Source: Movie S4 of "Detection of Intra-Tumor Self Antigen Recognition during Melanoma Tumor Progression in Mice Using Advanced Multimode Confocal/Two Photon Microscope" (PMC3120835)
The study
The authors built a fast confocal/two-photon microscope to film T cells inside B16 melanomas growing under the skin of living, anaesthetised C57BL/6 mice. They compare CD8+ T cells that recognise a melanoma self antigen (Pmel-1, specific for gp100) with CD8+ T cells specific for OVA, which this tumor does not express (OT-I).

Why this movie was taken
It gives the large view of both T cell types in one tumor, 7 days after transfer of 3×10^5 naive cells of each type. In the paper's co-transfer experiments, OT-I cells were primed with OVA peptide-loaded dendritic cells. Green (yellowish where bright): YFP-B16 tumor cells. Cyan: CFP-Pmel-1 T cells. Red/pink: GFP-OT-I T cells (pseudo-colour). Bird's-eye 3D rendering of six adjacent regions (3 × 2 mosaic); Methods give about 270 × 270 × 100 µm per region, overlapping by 50 µm. Frames are 77 s apart; the clock (top right) runs from 0 to about 40 min. The coloured arrows at lower left appear to be the rendering axes. The scale label is not legible.

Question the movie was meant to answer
Where are the two T cell types in the tumor, and how does each behave over time?

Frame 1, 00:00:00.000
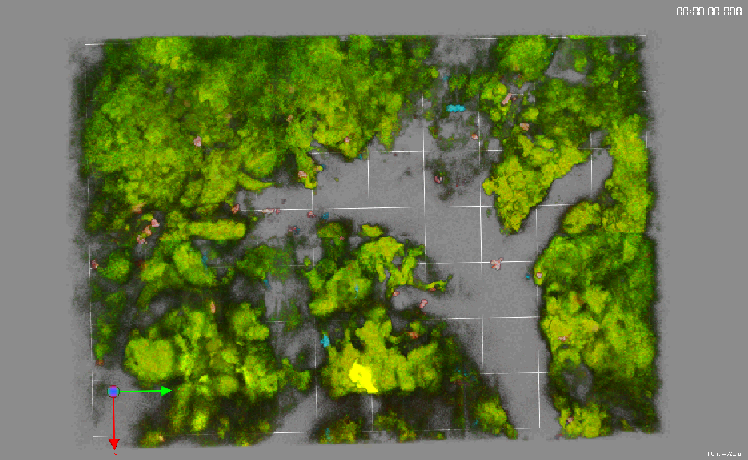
The system is a living B16 melanoma under the skin, infiltrated by two CD8+ T cell populations that differ in what they can recognise. Activated T cells generally enter tumors from blood vessels and crawl through the stroma between tumor nests, sampling peptide-MHC class I on the cells they touch. Known work shows that a strong T cell receptor signal raises calcium and tightens integrin adhesion, so a T cell tends to stop on its target, while one without antigen keeps searching. Pmel-1 cells can recognise gp100, if the melanoma presents enough of it. OT-I cells, probably made able to home to tissue by dendritic-cell priming, should find no OVA here. The comparison asks whether antigen specificity changes where T cells settle and how they move.

At the start, YFP-B16 cells form dense lobes separated by branching YFP-negative spaces, which could be stroma, vessels or unlabelled tissue. Both T cell types are already inside, sparsely scattered. OT-I cells appear more numerous, so entry evidently does not require tumor antigen; many lie along lobe margins and in the gaps, with a small group at one margin. The fewer visible Pmel-1 cells also lie mostly near edges and gaps, though overlying tumor could hide deeper cells. Motility and killing cannot be judged yet.

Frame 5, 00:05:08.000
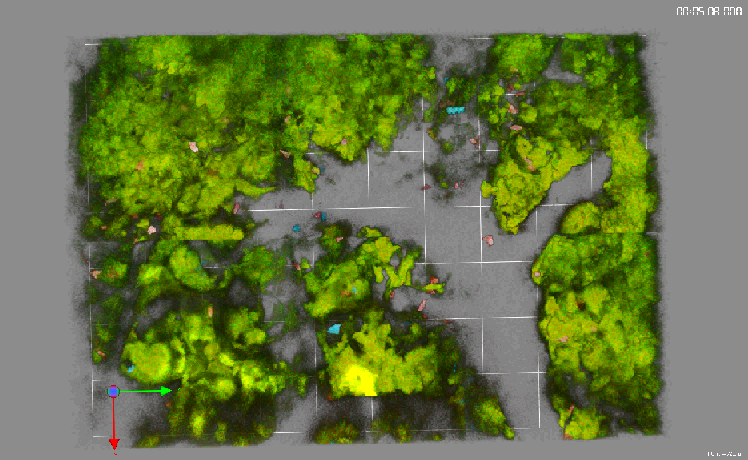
Both T cell populations are actively migrating through a nearly steady tumor: the nests shift by only about 3-5 µm, far less than the moving cells, so this is T cell crawling rather than tissue drift. One OT-I cell advances step by step down a YFP-negative gap between two lobes, covering roughly 45 µm in 5 minutes if the mosaic dimensions hold; another in the broad central space changes shape as it crawls to the side of the nearest lobe tip, ending about 30 µm from its start. The OT-I group at the far tumor margin thins to one obvious cell, by dispersing or moving out of view. Such travel fits antigen-independent searching, probably guided by matrix or chemokine, but other OT-I cells barely move.

Several Pmel-1 cells remain local: a bright one lingers at a lobe edge before shifting slightly into a notch, and others, including the elongated signal near the upper gap, hold their places. Probably some are retained by gp100 recognition, though crowding could also slow them. Other Pmel-1 cells appear or vanish, perhaps by changing depth, so slow movement is not universal. Killing is not evident.

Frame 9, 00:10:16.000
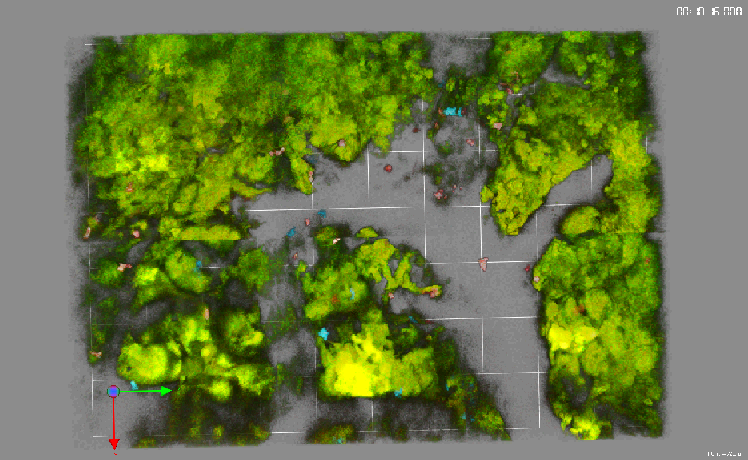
The two T cell populations now differ more in how they roam than in whether they move. The bright Pmel-1 cell moves deeper into the lobe notch, changes shape, then doubles back to the edge, ending only about 15 µm from its start after a much longer path. It is confined but still crawling, which fits repeated, short sampling of gp100-bearing targets better than a firm stop. Another Pmel-1 cell stretches and slides along a rounded lobe. The elongated signal in the upper gap and the cell inside a nest stay nearly in place.

Some OT-I cells also travel: one covers roughly 35 µm along a gap between nests. The OT-I cell in the central space pauses near the lobe tip for about two and a half minutes, then turns back and crawls some 30 µm, ending about 15 µm from where it began the movie. Reversing in open space, with no tumor cell to hold it, fits a searching cell without a target. An OT-I cell beside a Pmel-1 cell moves off while its neighbour stays. Yet another OT-I cell remains lodged in a lobe, so crowding or matrix can probably hold cells without antigen. New small Pmel-1 signals may reflect a depth shift, since YFP also brightened. No tumor loss is evident.

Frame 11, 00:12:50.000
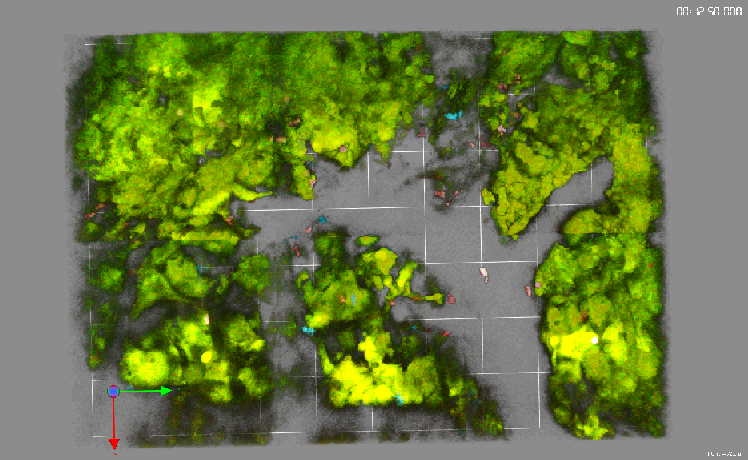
The bright Pmel-1 cell leaves its notch: it stretches, crosses the dark cleft and settles as an elongated body against the corner of the neighbouring nest, about 18 µm away. It had worked along the first nest's edge for some ten minutes before going, so any gp100 contact there held it for a while without fixing it. Weak antigen presentation could explain that; in lymph nodes, low to moderate peptide-MHC gives transient, mobile contacts while high levels stop the cells [PMC6743022]. Calcium or contact imaging would be needed to show it here.

OT-I cells keep exploring. One holds at the tip of a thin tumor strand, then steps off into the central space, covering about 20 µm mostly in the second half. Another, between nests, moves against the local shift. The OT-I cell already in the central space lengthens, but its 14 µm displacement is mostly the slide of the tissue around it, so it is nearly stationary.

The lower central nest itself slides about 10 µm, carrying the Pmel-1 cell at its base. The small shifts of the upper-gap and in-nest Pmel-1 cells are therefore probably passive, and both remain retained. Several small T cell signals vanish or emerge, possibly through depth change.

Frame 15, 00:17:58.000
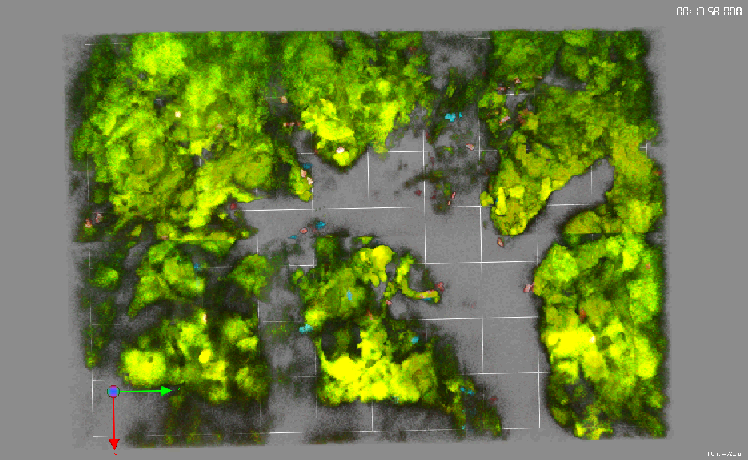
The Pmel-1 cells continue to crawl locally. The cell that crossed the cleft now stays at the corner of its new nest for the whole five minutes, bending and rounding within about 10 µm. Gp100 engagement could hold it, but so could a tight corner. Another Pmel-1 cell comes into view at the tip of the thin tumor strand about halfway through, touching an OT-I cell there, and then lies along the underside of the strand. The upper-gap and in-nest Pmel-1 cells still barely move.

OT-I cells both travel and dwell. One climbs about 30 µm in roughly four minutes through the gap between nests, reaches a Pmel-1 cell's side, then is no longer distinguishable. The cell that left the tumor strand appears to return to its tip, where other OT-I signals also sit, so revisiting tumor does not require cognate antigen. A pair on a small lobe and a cell in the neighbouring rounded lobe stay put, probably through adhesion or confinement. The central-space OT-I cell disappears; its fate is unclear.

Other new Pmel-1 signals appear as overlying YFP shifts and brightens, probably reflecting depth or tissue movement. Killing is not evident.

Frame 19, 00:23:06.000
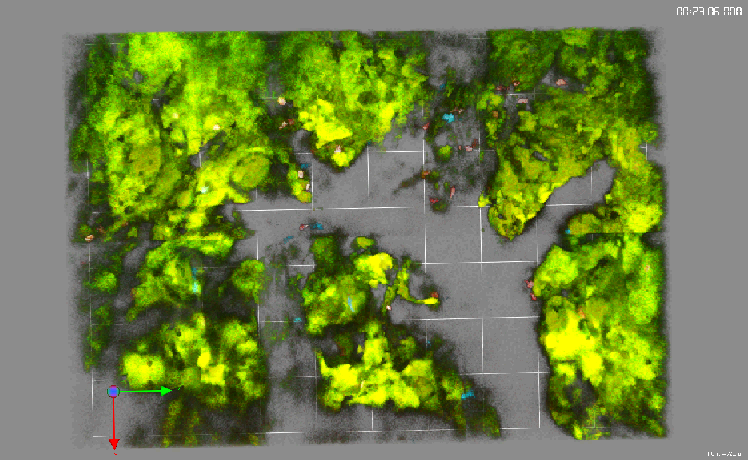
Both T cell populations keep mixing crawling with dwelling, and they share the same niches. Beside the Pmel-1 cell above the central nest, a second OT-I cell becomes clear, perhaps the one lost there earlier. It stretches toward the small tumor lobe and is then lost, while the Pmel-1 cell stays within about 10 µm. At the thin strand, the Pmel-1 cell lying under it works round the tip for nearly four minutes, beside the lingering OT-I cell, and is then gone. The tip therefore holds both cell types, which points to adhesion, chemokine or geometry as well as antigen.

The Pmel-1 cell at the nest corner fades, then reappears about 20 µm away in the gap, if it is the same cell; its contact there was temporary, as expected if gp100 signalling is too weak for a lasting stop. The in-nest Pmel-1 signal lengthens and bends without leaving: its position follows the nest, but its changing outline suggests it may be probing its neighbours. No tumor cell loss is evident.

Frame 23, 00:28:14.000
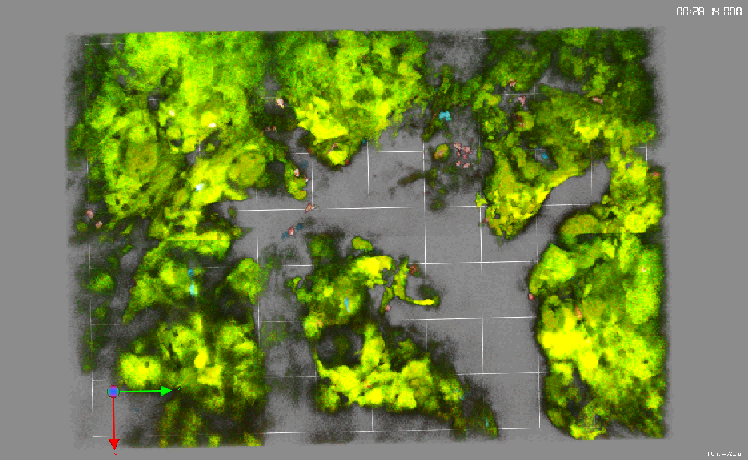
OT-I cells now gather locally in a tumor without OVA. In the upper gap, one crawls about 45 µm in 5 minutes, mostly after the first minute, and joins others already there to form a tight cluster. Shared chemokine cues or matrix tracks could bring them together; cognate antigen is an unlikely cause. Another OT-I cell appears at the tip of the small lobe and seems to step off into the central space, while its neighbours remain. The OT-I cell at the strand tip is gone after the first minute or so.

Above the central nest, an OT-I cell and two Pmel-1 cells stay within a few cell widths as the OT-I cell and the nearer Pmel-1 cell drift the same way by roughly 15–20 µm. A shared path explains this better than gp100 arrest. The upper-gap and in-nest Pmel-1 cells remain retained. Another Pmel-1 signal emerges in a pre-existing opening within a lobe; that gap's changing outline is not evidence of killing.

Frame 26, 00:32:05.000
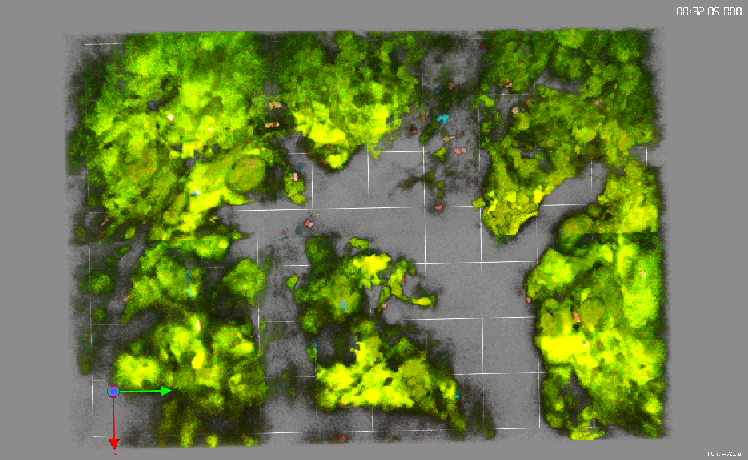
The OT-I gathering in the upper gap was temporary: the cells stay tightly packed for about a minute, then spread apart, leaving separate cells in the gap and along the nearby lobe margin. By the end, another OT-I cell lies roughly 60 µm away at the edge of the central space, having either crawled out quickly or risen from deeper tissue. Such loose association fits crossing paths or a weak shared cue better than lasting adhesion, as expected without OVA.

Above the central nest, one OT-I cell crawls about 20 µm toward its neighbours, mostly in the first two and a half minutes. Two OT-I cells then sit beside two Pmel-1 signals, so this niche, rather than gp100 alone, probably slows both populations.

The upper-gap and in-nest Pmel-1 cells remain retained, but several OT-I cells on tumor edges also dwell. The Pmel-1 signal in the lobe opening is gone within 77 seconds while the opening is still clear; YFP closes over part of it only later. That cell therefore probably crawled away or deeper and was not simply covered by tumor. The thin tumor strand changes outline without clear evidence of killing.

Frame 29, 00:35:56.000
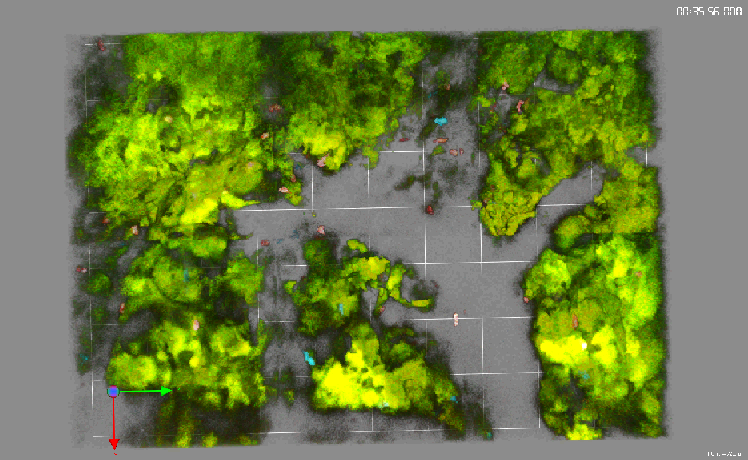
The two populations separate a little where they had gathered above the central nest. Two OT-I cells move apart, one steadily by about 25-30 µm along the gap and the other by roughly 15 µm the opposite way, while the Pmel-1 signal between them stays within about 10 µm. That weakens my suggestion that this niche slows both alike. Weak gp100 engagement could hold the Pmel-1 cell, but so could a difference in local confinement.

At the tumor strand, an OT-I cell occupies the tip. A minute later one OT-I cell lies just beyond the other side of the tip and another about 35 µm out in the central space, which then elongates and shifts only about 10 µm. The outer one is more likely a second cell rising from depth, since reaching it would need an unusually fast departure and the tip is still attended. Yet OT-I cells also dwell, with two in the upper gap, one newly visible at a lobe tip and a pair forming on the small lobe, so holding needs no OVA.

A bright Pmel-1 cell emerges at the lower nest's corner and lingers there, possibly the one that left earlier. The upper-gap and in-nest Pmel-1 cells remain retained. Killing is not evident.

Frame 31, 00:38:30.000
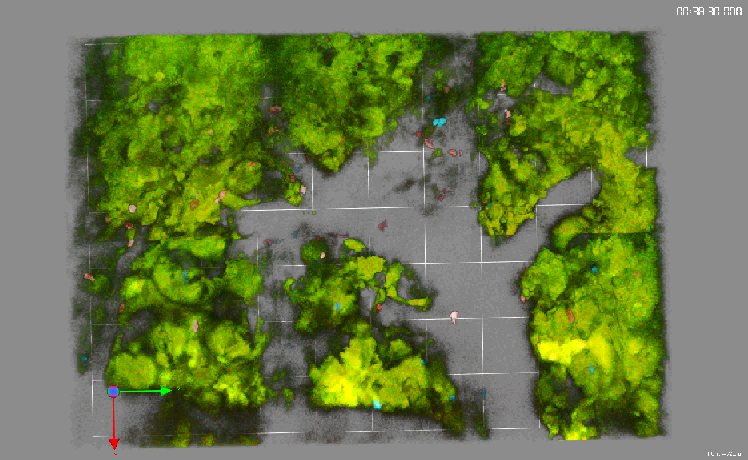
The OT-I cells alternate short bursts of crawling with pauses. On the small lobe, the brighter of the pair crosses about 20 µm of tumor surface in the first 77 seconds, then holds on the opposite face. Another in the upper central space stays nearly still before shifting about 20 µm. A third moves steadily, about 15 µm along the left-hand gap. The OT-I cell out in the lower central space has no tumor neighbour to engage, yet it stays within a few micrometres and rounds up, so pausing there reflects matrix contact or the cell's own stop-and-go rhythm.

The bright Pmel-1 cell at the lower nest's corner fades to a trace slightly farther off within 77 seconds and is then gone, so gp100 contact there, if any, did not produce a lasting arrest; it may have crawled deeper. The upper-gap and in-nest Pmel-1 cells remain retained. Another Pmel-1 cell becomes clear at the lower edge of the same nest, and one more in the right-hand tumor, both as YFP dims, so they were probably revealed and had not newly arrived. YFP dims without lobes shrinking, so this is not evidence of killing.

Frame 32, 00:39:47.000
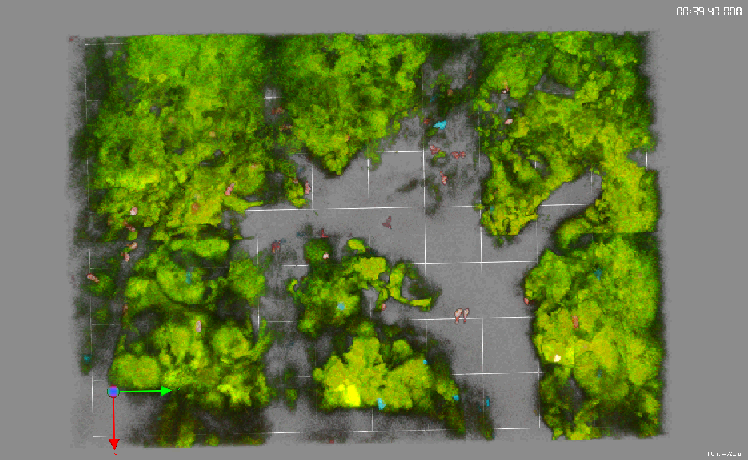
The tumor ends the movie as it began, with both T cell populations distributed along its margins and gaps and no visible killing. Most retained Pmel-1 cells, including those in the nests, shift only about 5 µm together with their surroundings, so this is probably tissue movement. The bright Pmel-1 cell in the upper gap flattens in place. The bright YFP patches dim without the nests shrinking.

OT-I cells include the more mobile ones: one in the upper central space advances about 20 µm toward the upper gap, and another emerges in the left-hand gap, while those on the small lobe dwell. In the lower central space, one OT-I body becomes two side by side. Division is possible, but other OT-I cells also look doubled, which favours motion during imaging.

Overall, Pmel-1 cells tend to stay local, as gp100 recognition would predict, but some roam. At least two OT-I cells have also kept their places against tumor, within about 10 µm of the moving tissue, since the start. Antigen may bias retention, but long holding clearly does not need it, so adhesion, confinement and shared cues must also act.

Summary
Activated CD8+ T cells crawl through tissue between tumor nests, sampling peptide-MHC class I. A strong receptor signal is known to slow them; without one they usually keep searching. Here both populations are already inside the B16 tumor at 0:00, mostly along nest margins and in YFP-negative gaps.

OT-I cells alternate travel and pausing: gap crossings of about 30-45 µm in roughly 5 minutes are seen by 5:08, 17:58 and 28:14, and one in the central space reverses by 10:16. Others dwell; at least two stay against tumor for all 40 minutes, within about 10 µm of the tissue. Several OT-I cells gather in the upper gap near 28 min and spread apart by 32:05.

Many Pmel-1 cells stay local. Those in the upper gap and inside a central nest remain throughout, drifting nearly 30 µm over 40 minutes; nearby tumor slides the same way, leaving only about 5-10 µm of their own. Others roam: one crosses a cleft by 12:50, dwells until about 18 min, and is probably the cell that moves on by 23:06. No killing or nest loss is evident.

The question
Partly answered. Both T cell types occupy the same regions, chiefly tumor margins and gaps. OT-I cells appear more numerous there, while a few Pmel-1 signals also lie within nest outlines (0:00, 12:50, 23:06, 39:47). OT-I cells include more travellers: among cells followed for five or more frames, the fastest quarter of OT-I displacements over 5 minutes exceeds about 13 µm, against about 7 µm for Pmel-1. Typical values are close, about 5 and 4 µm, and only six Pmel-1 tracks were long enough. The behaviors therefore overlap: OT-I cells can hold as long as the retained Pmel-1 cells, and some Pmel-1 cells leave tumor contacts. Gp100 recognition is a plausible cause of retention, but the movie does not show it. Dense YFP, depth changes, few Pmel-1 cells and different priming limit the comparison; depth-resolved tracking relative to local tissue is needed.

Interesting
1. A bright Pmel-1 cell stays in the upper gap for 40 minutes with dim YFP along one side, so it may be touching B16 cells at the nest edge. Weak gp100 signalling, a stromal cell cross-presenting gp100, or matrix could hold it; two OT-I cells hold as long without OVA. Retention: fairly sure; cause: low confidence. Test with T cell calcium imaging, gp100-deficient B16, and hosts whose stroma cannot present gp100.

2. OT-I cells gather briefly in the upper gap around 28 min, then disperse without known cognate antigen. A chemokine source or converging matrix tracks could explain this, as could chance; image doubling may inflate the count. Gathering: moderate confidence; shared cue: low. Test by blocking CXCR3, imaging collagen and vessels, and comparing clustering with randomised tracks.

3. The thin tumor strand's tip is repeatedly occupied: by OT-I cells around 5-12, 15-24 and 33-35 min, and by a Pmel-1 cell beside OT-I from about 15:24 to 21:49. It may be an adhesive or guidance site independent of antigen. Reuse: fairly sure; mechanism: speculative. Test with LFA-1 blockade and stromal labelling.

